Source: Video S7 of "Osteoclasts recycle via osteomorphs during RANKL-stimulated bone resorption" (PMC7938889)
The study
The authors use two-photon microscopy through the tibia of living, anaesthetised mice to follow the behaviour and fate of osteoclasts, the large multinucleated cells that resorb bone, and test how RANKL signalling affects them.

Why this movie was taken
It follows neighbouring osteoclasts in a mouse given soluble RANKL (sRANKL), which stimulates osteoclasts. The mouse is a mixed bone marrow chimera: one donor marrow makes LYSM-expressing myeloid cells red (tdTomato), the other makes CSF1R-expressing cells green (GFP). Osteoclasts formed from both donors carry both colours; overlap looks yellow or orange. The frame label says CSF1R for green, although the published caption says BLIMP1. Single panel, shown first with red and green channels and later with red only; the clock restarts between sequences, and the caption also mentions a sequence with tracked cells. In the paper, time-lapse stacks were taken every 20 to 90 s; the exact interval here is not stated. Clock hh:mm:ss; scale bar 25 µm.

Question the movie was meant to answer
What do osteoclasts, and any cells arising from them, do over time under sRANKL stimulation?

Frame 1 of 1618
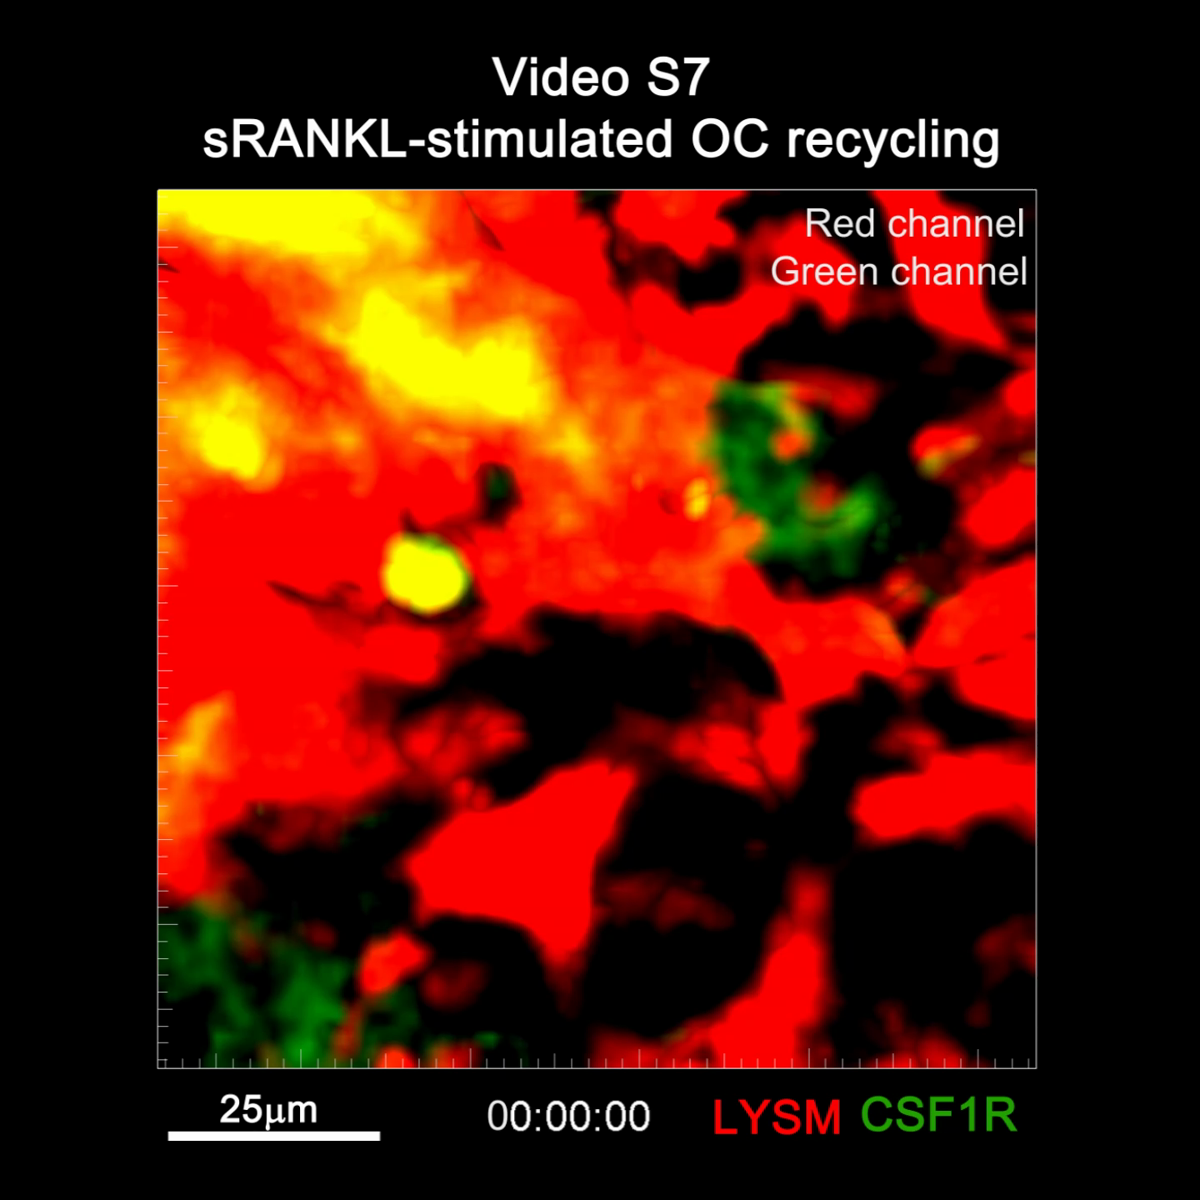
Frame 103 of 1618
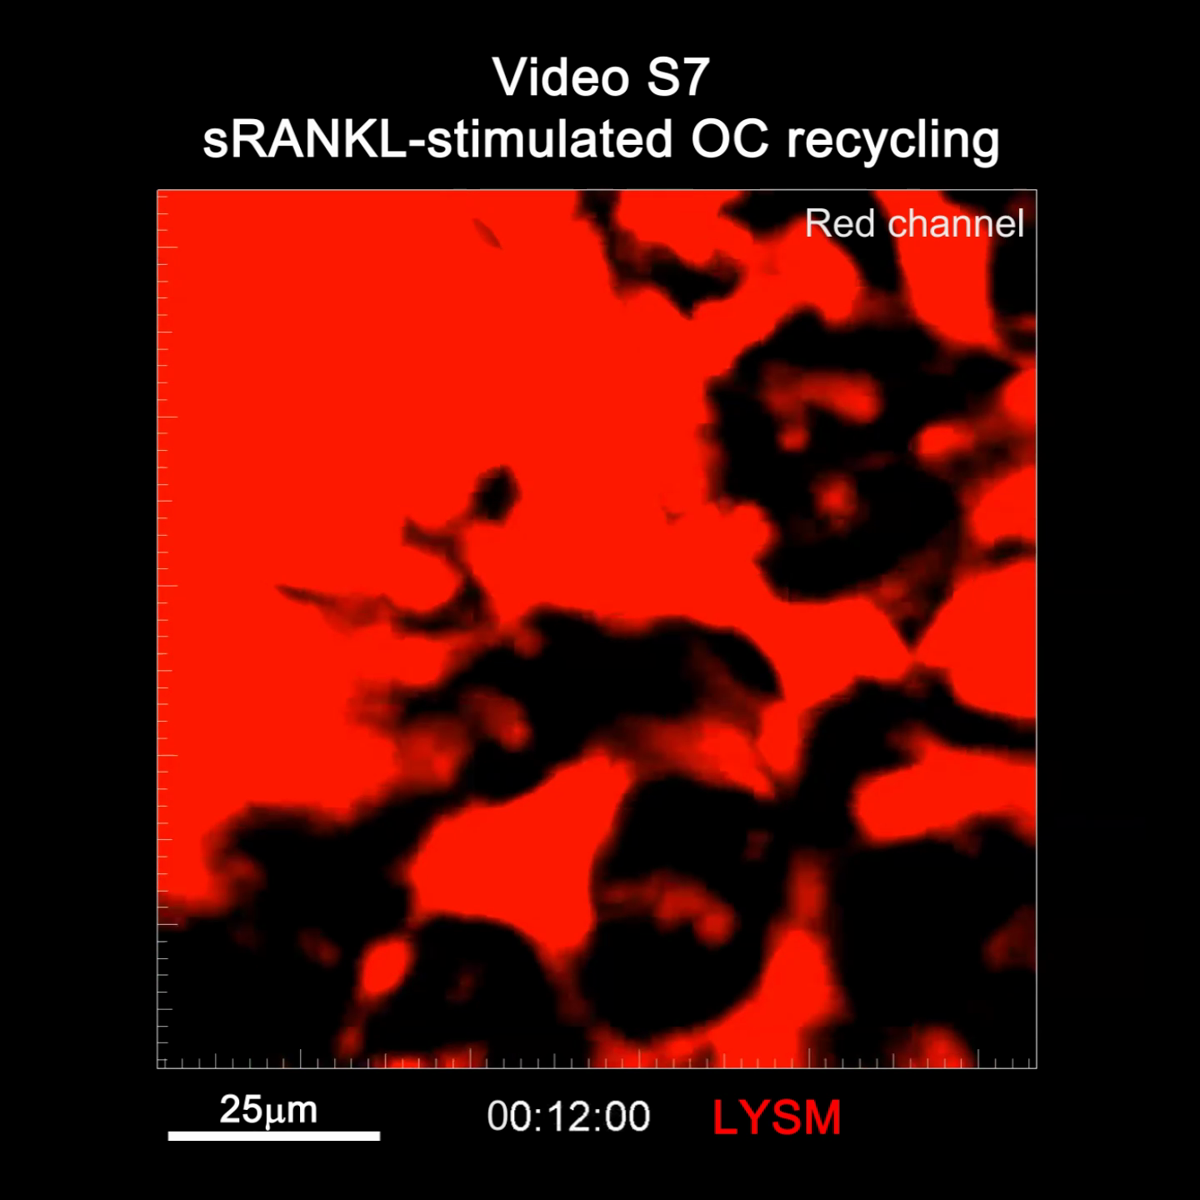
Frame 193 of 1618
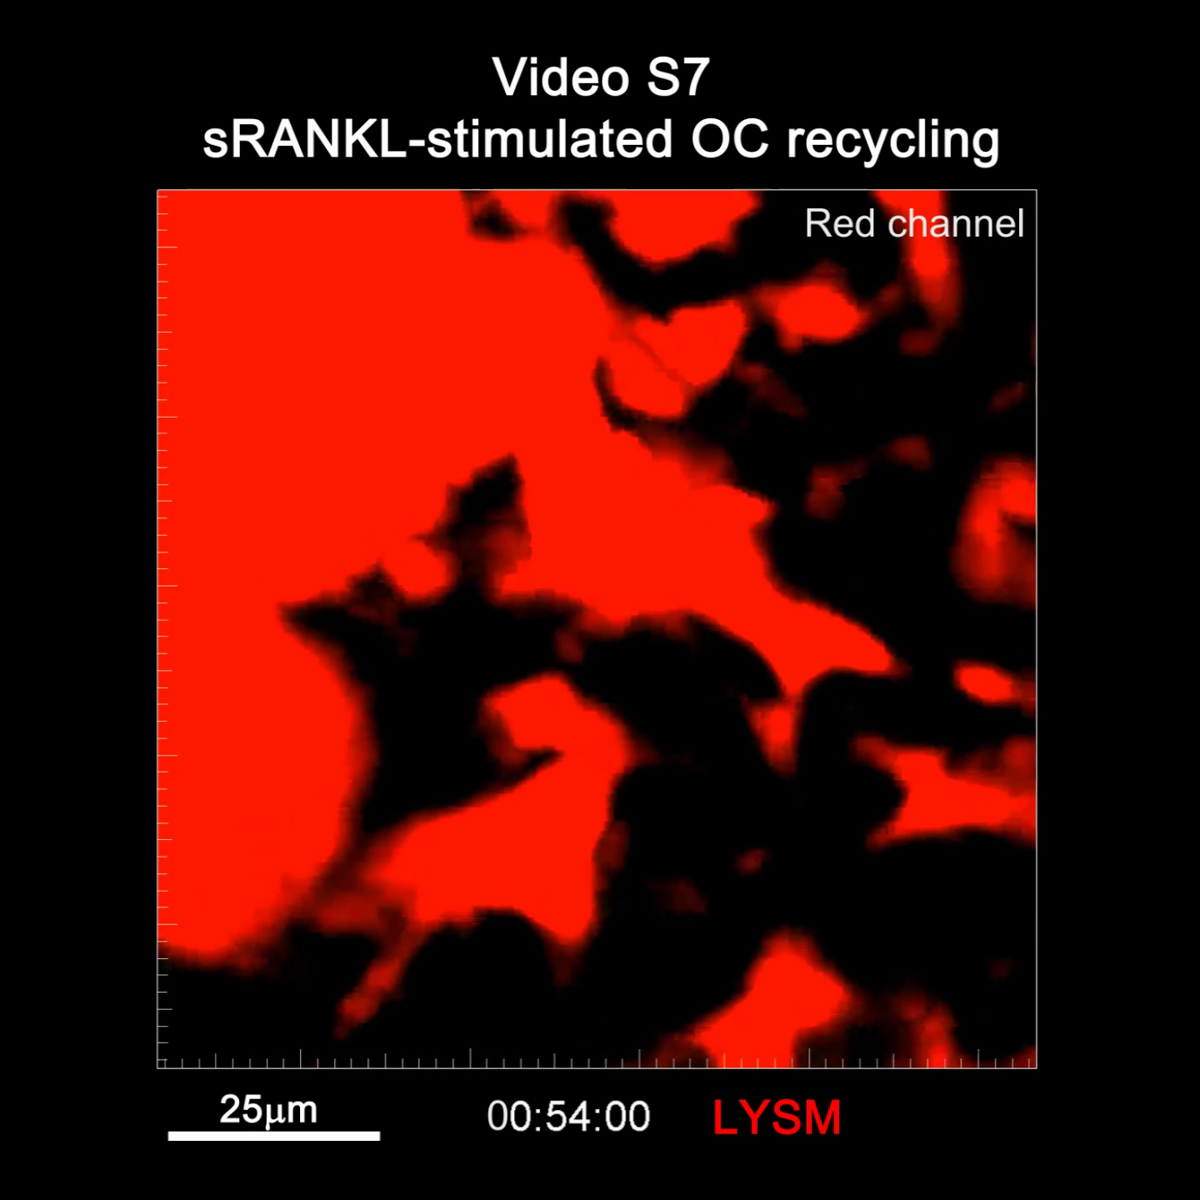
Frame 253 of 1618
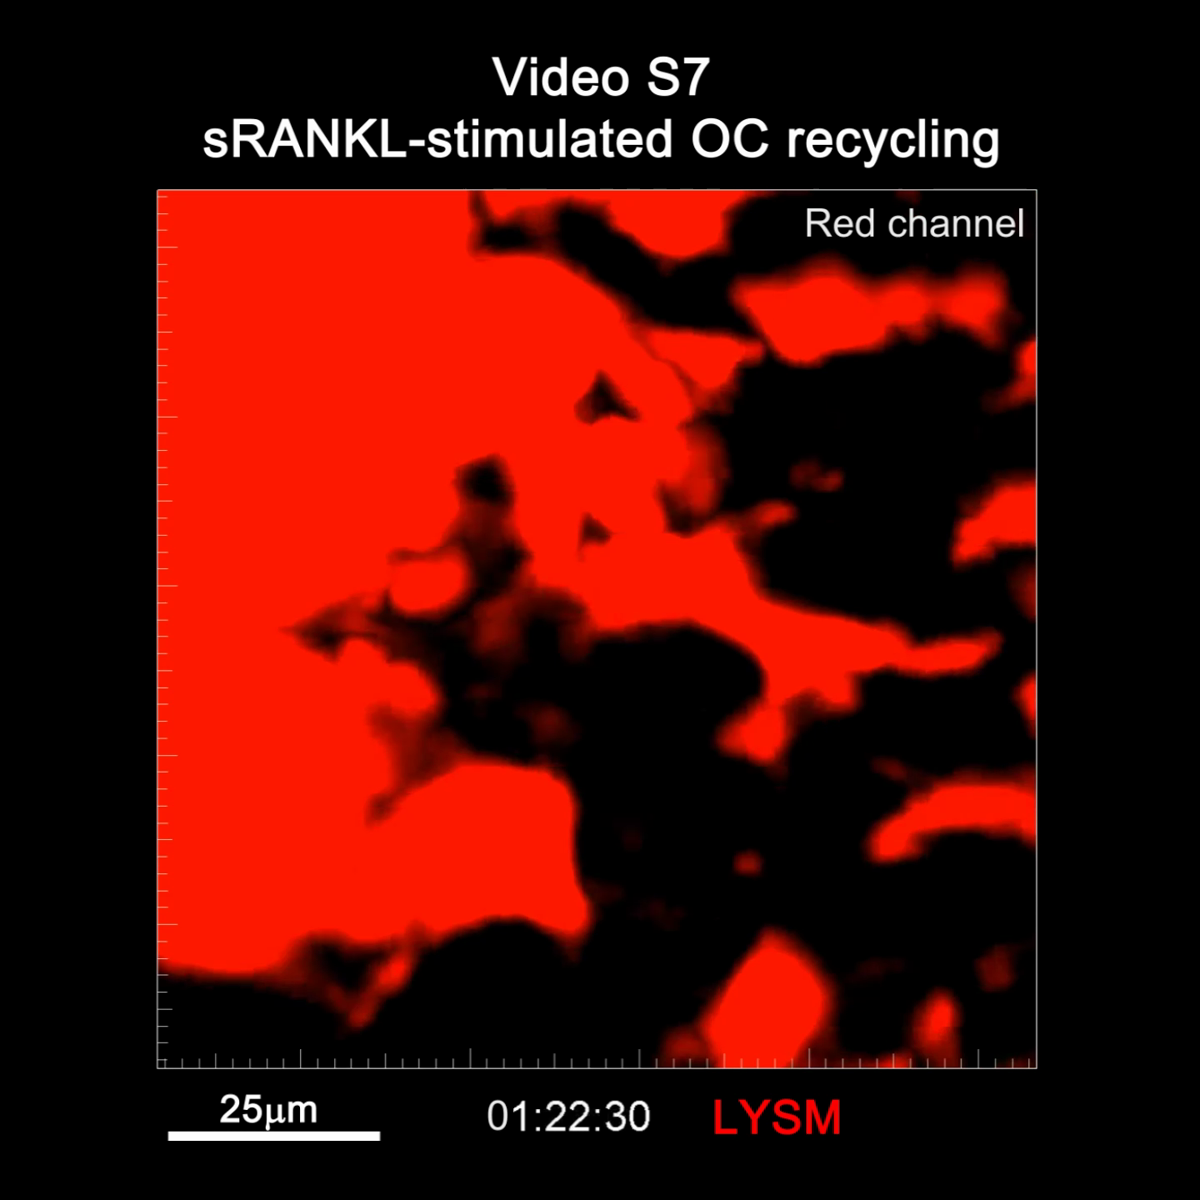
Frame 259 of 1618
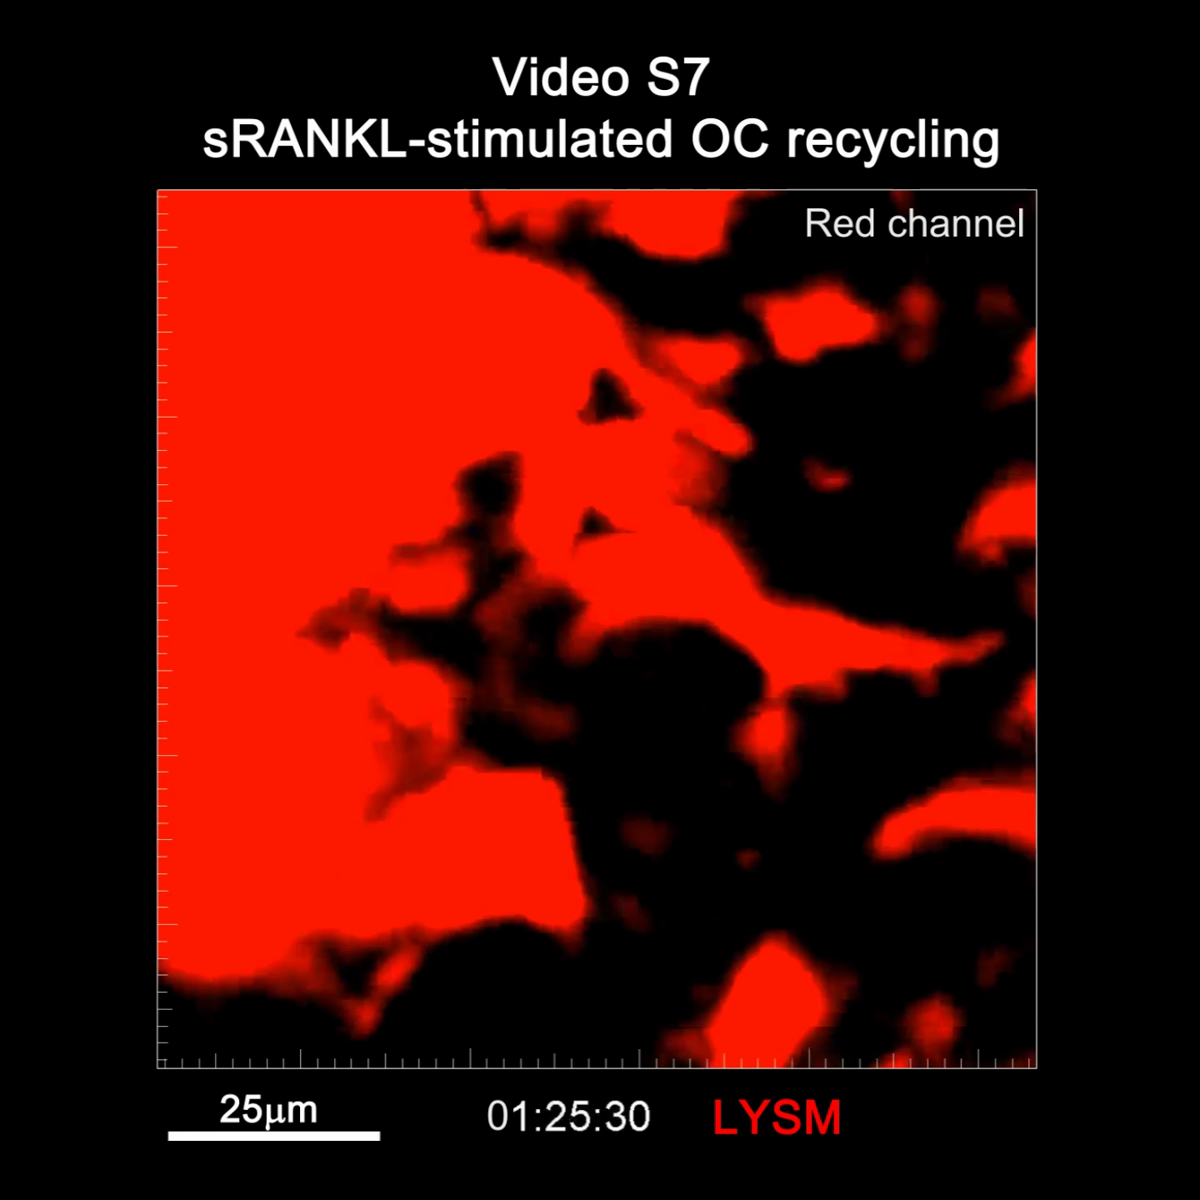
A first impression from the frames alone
The arm may be tethered at one fixed point, so the outer piece is left behind rather than shed. The side process is present at time zero, fades and returns, and is still under the outer piece at 3:42. By my estimate from the sheets it shifts by about 6 µm overall, in nearly the same direction and amount as the round body beside the left mass. Both therefore look stationary in the tissue, and the shift is mostly field jumps. Meanwhile the arm's tip and near end move much more. The part that stays after the notch division is the part bearing this process, while the inner part stays with the territory. A guess is that a local adhesion holds the outer piece while contraction pulls the rest away, so anchorage sets where the syncytium divides.

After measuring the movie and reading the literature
A fixed side process on a dividing osteoclast
In one osteoclast arm in a living mouse, a small side process stayed within about 2 µm of one spot, measured sideways, while the arm changed length and its outer part split off twice, but nothing shows that the process holds that part or decides where it splits.

Tests that the reader's idea needs but that cannot be run here come first: registration on bone signal, an actin or integrin marker, and a count in other cells. None of these channels is in the movie. So adhesion, contraction and cause are untested. One test that could be run, the motion of the two parts after division, came out against the idea at the second division and is ambiguous at the first.

Osteoclasts given sRANKL split and rejoin. Here the outer half of one arm separates, refuses and separates again, as mapped in Fig 4A-C. The reader noticed a short process beneath this arm and proposed that it holds the outer part while the rest is pulled away.

The fixed position largely holds, for one process in one cell. The movie is assembled from sequences with field jumps at four joins. After these are removed, an unguided search places the process at one sideways position in 75 of 76 time points from about 0:15 to 2:48, and in 85 of 107 overall; it fails in 15 of 16 points when a brighter cell sits alongside. In those frames the process can mostly still be seen by eye, with the arm tapering onto it. Its distance from a dark hole is 33.7 µm, sd 0.73, but a control shows that my narrow tracking window makes such a small spread partly automatic. During the faint phase its continuity with the arm is not shown (1 of 11). Late in the movie the arm's tip retreats once, to just beyond the process, and then extends again.

The mechanical part is weak. After the second division the daughter moves outward by 5 to 6 µm and the parent's facing edge ends where it began: the daughter leaves, it is not left. At the first division the parent's edge does retreat, by 2.3 µm, but separation is intermittent in my segmentation (10 of 24). Both pieces keep the process, yet its distance from the cut differs about twofold, and both cuts appear just after a sequence join, which blurs their timing.

In S5 and S8 no such process was evident (0 of 2). In S2 processes look stable without fission, so stability is ordinary.

The paper does not report this process; it only speculates that adhesion asymmetry may help daughters separate. Division by compartments moving apart, with refusion, was seen in culture in 2012, and traction cytofission is known in Dictyostelium. What is new is a single position record, of modest interest.

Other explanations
1) A separate stationary object touching the arm (another cell's process, canal or vessel-linked structure), about 25%. For: faint and apparently detached in frames 391-433; only red shown; no bone channel. Against: broadens into the arm at 304-370 and 436-490, and merges with it at 517-550.
2) Anchorage sets where the syncytium divides while contraction pulls the rest away (the reader's guess), about 8%. For: pieces keep the process (2 of 2), parent edge retreats 2.3 µm at division 1. Against: division 2, unequal cut distances, 0 of 2 other fission movies.
3) Different cells passing beneath, about 2%: unguided position is the same in 75 of 76 time points to 2:48. A different bright cell does arrive beside it later.
4) Display or registration effect, about 5%: red is saturated; both divisions appear 0-3 min after a sequence join (1:28:30, 3:27:00), so their timing is weak. The process is on both sides of every join.

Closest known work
PMC3349023 (opened, nearest): osteoclast compartments in culture migrate apart, bridges thin and break, parts can refuse. Same: separation by movement, refusion. Differs: in vitro; bridges not firmly attached; small mononuclear cells often at the break; no fixed side process. PMC7938889 (opened): same movie and divisions, adhesion asymmetry only as speculation. PMC5735089 (opened): describes traction-mediated cytofission in Dictyostelium on a substrate. PMC2645504 (opened): crawling-driven cytofission model. PMC5765046 (abstract only): podosome rosette fission, different scale. Left as new: the position record of one fixed process on one dividing arm in vivo.

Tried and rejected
Phase correlation failed on a library argument; block NCC used. Wide-window centroid jumped to the bright neighbour after frame 454, so a narrow window was used; its null shows the low sd is partly built in, so unguided counts are now the main evidence. Other landmarks are less fixed over the movie (bottom cell sd 15 px, right cell end 25 px). The hole's y shifts about 30 px in the registered frame, so the main claim is for x only. Automatic tip and edge traces join neighbouring cells at many points (14 of 24 after the first join) and are quoted only where clean. S2, S5, S8 judged by eye.

